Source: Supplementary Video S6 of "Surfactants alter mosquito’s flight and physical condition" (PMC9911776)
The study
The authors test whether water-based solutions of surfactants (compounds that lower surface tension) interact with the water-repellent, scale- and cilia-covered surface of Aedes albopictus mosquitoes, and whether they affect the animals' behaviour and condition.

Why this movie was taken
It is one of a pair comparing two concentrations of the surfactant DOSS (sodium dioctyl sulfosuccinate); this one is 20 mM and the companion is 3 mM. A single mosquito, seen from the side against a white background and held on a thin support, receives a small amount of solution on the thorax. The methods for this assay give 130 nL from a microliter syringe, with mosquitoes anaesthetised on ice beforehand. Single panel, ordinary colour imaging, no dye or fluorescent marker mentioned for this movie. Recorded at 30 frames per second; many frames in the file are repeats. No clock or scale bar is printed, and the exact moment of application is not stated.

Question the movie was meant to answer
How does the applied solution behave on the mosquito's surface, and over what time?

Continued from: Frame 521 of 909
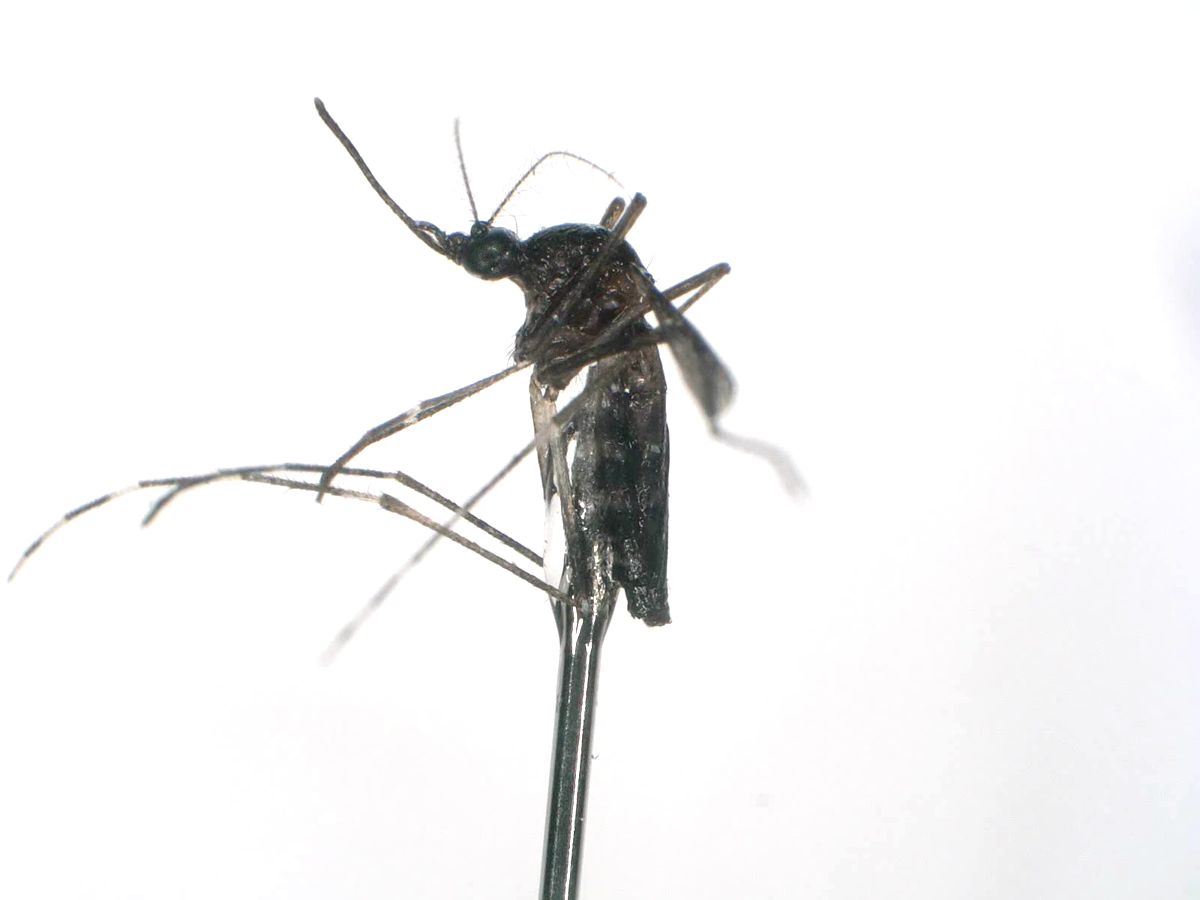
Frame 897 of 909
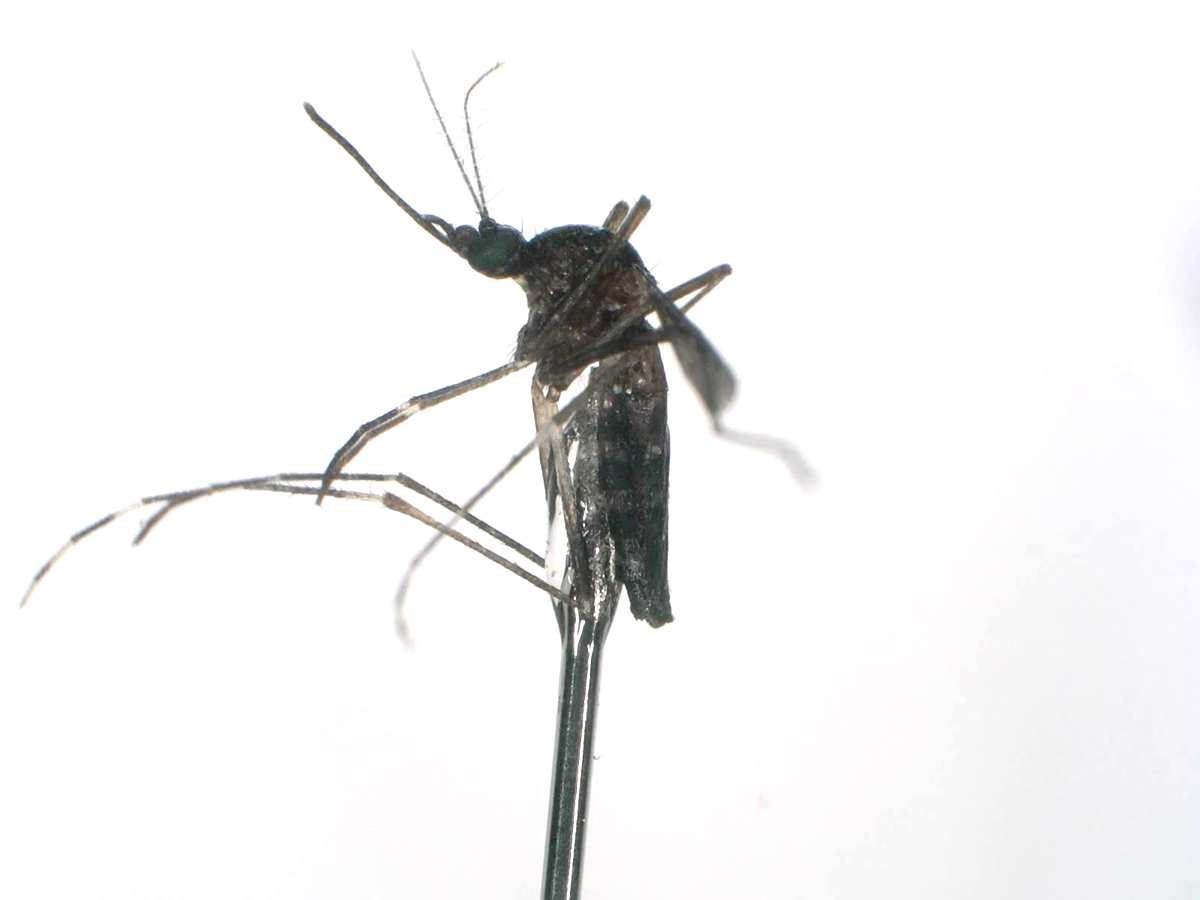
The mosquito has become almost motionless, with only slow changes in its head appendages and leg tips over about 12.5 s. The proboscis settles a little, coming to rest by about 19.5 s. The tarsus of one lower leg curls inward between about 19.4 and 21.5 s, then holds, while the upright antenna leans forward from about 20 to 22 s. The antenna arched over the thorax stays bent until at least 23.6 s, then rises, most quickly around 26 s, and swings forward, lying nearly beside its partner by 29.9 s. Weak muscle activity at the antennal base could produce this, but release of a wet, bent antenna as its film drains or dries is also possible, so this alone does not prove active control.

The main leg joints stay fixed, unlike the earlier sub-second kicks. Lack of touch may suffice, but fatigue or early knockdown, perhaps from liquid impeding the spiracles, is also possible; without renewed contact, responsiveness is untested.

No bead forms. Bright highlights on the thorax decline steadily, by about a fifth over the interval, and a thin pale line reappears between the paired forelegs, suggesting thinning or drying of the film. The near wing remains a wedge against its leg, so its resting shape has not recovered.

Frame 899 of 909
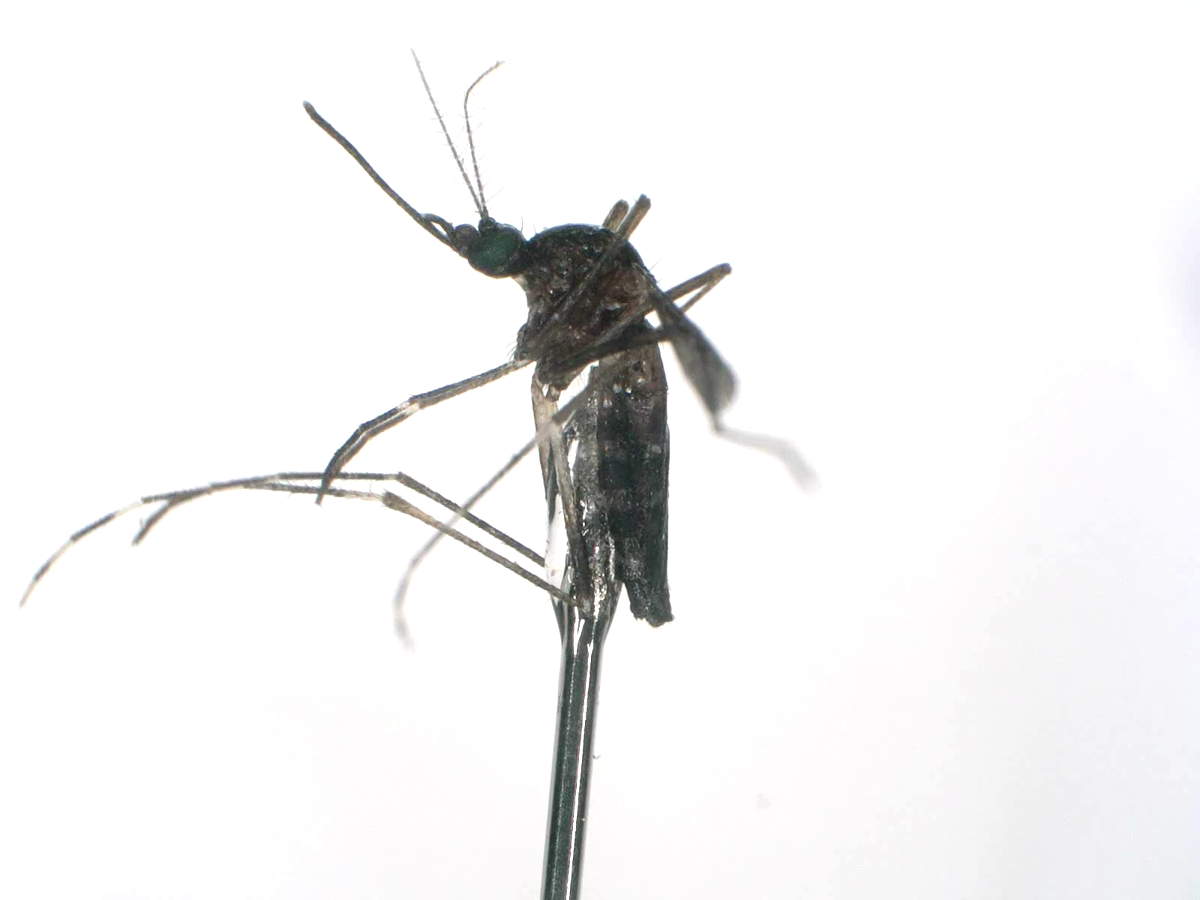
The mosquito did not visibly change over these 0.07 s: its antennae, proboscis and legs hold their positions, and the slow forward swing of the antenna has stopped or is too slow to register. So short an interval cannot separate simple rest without touch from fatigue or early knockdown, and it adds no evidence of breathing difficulty.

The surface state also holds at about 30 s. The thorax remains dark reddish-brown without its baseline white patches, no bead has gathered, and the near wing is still a narrow wedge. The solution has therefore not drawn back into a drop in the roughly 24 s since the flank was wetted, which fits surfactant-coated cuticle and scales that stay wettable. Whether liquid still fills the scale layer or has partly dried to a residue cannot be told here. The abdominal bands remain muted, with no further spread.

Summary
The mosquito's covering of scales and hairs normally traps air and repels water. A concentrated surfactant solution can displace that air and spread. The thorax was dry at the start. Needle contact from about 4.7 s evoked flutter and leg movement, so chilling no longer suppressed activity. After a second contact at about 5.5 s the white flank patches dulled within about 0.4 s, and by 6.0 s the flank was glossy, as expected when liquid fills light-scattering air gaps. Liquid necks joined needle and thorax during later contacts (clearest at 8.8 to 9.0 s), but no bead stayed on the animal.

The film then changed other parts. By 6.3 s the near wing was a dark wedge against a leg; the head and eye changed at 7.3 to 7.7 s; the far wing closed on the abdomen at 9.2 to 9.4 s; and the abdominal bands faded mainly between 9 and 14 s. Until the needle left at about 13.9 s the mosquito met many contacts, though not all, with fast, coordinated kicks, favouring touch as the main trigger. It then grew quiet, moving mainly its antennae, its proboscis (until about 19 s) and a lower leg. At 30 s its surface still looked wetted or residue-coated. Without another touch, rest, fatigue and knockdown cannot be separated.

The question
The solution spreads as a thin film rather than beading, at several speeds. Frames 167 to 181 show the flank wetting within about half a second of the second contact; the silvery marks on the dorsum may fade earlier, near frame 155. Frames 219 to 231 show the head and eye changing about 1.5 s later. Between frames 275 and 411 the abdominal bands lose about two thirds of their contrast, also in frames with no leg in the way, so this spread takes seconds; after frame 459 it is stable. Highlights on the thorax then decline by about a fifth from 17 to 30 s, suggesting slow drying or absorption. In Supplementary Video S7, probably the 3 mM companion, liquid stood as a glossy mound on the dorsum for several seconds, which this animal never showed; that is one animal each. Volume per contact and spiracle entry are not resolved.

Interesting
1. Both wings collapsed. The near wing was repeatedly carried up and down with a near-side leg, whose tarsus projected from its tip, and the far wing closed against the abdomen just after fresh liquid bridged to the thorax. Wet membrane stuck to leg and body by capillary force would prevent flight. Confidence is moderate to high for adhesion; foreshortening exaggerates the wedge. A wing also narrows in S7, so this may not need 20 mM. Water and dry-needle controls filmed from two angles, then flight tests after rinsing, would separate wetting from damage.

2. The eye changed from matt black to a coloured sheen within about 0.3 s while the white scales behind it faded. Mosquito eyes carry nanoscale bumps that shed fog droplets (PMC7552737), so this may mark film reaching the cornea, by creep along the neck or by foreleg wiping. Confidence is moderate; the head also turned. Dyed solution and fixed-angle close-ups could test it.

3. Vigorous kicking gave way to near-stillness after about 14.6 s. Loss of touch could explain it, but in S7 the legs kept sweeping at intervals until about 29 s without a needle, so stillness here may reflect more than missing touch: fatigue, stuck appendages or impeded spiracles. Confidence in knockdown is low with one animal each. Standardised touches over minutes, with respirometry and volume-matched water or local spiracle application, would help.

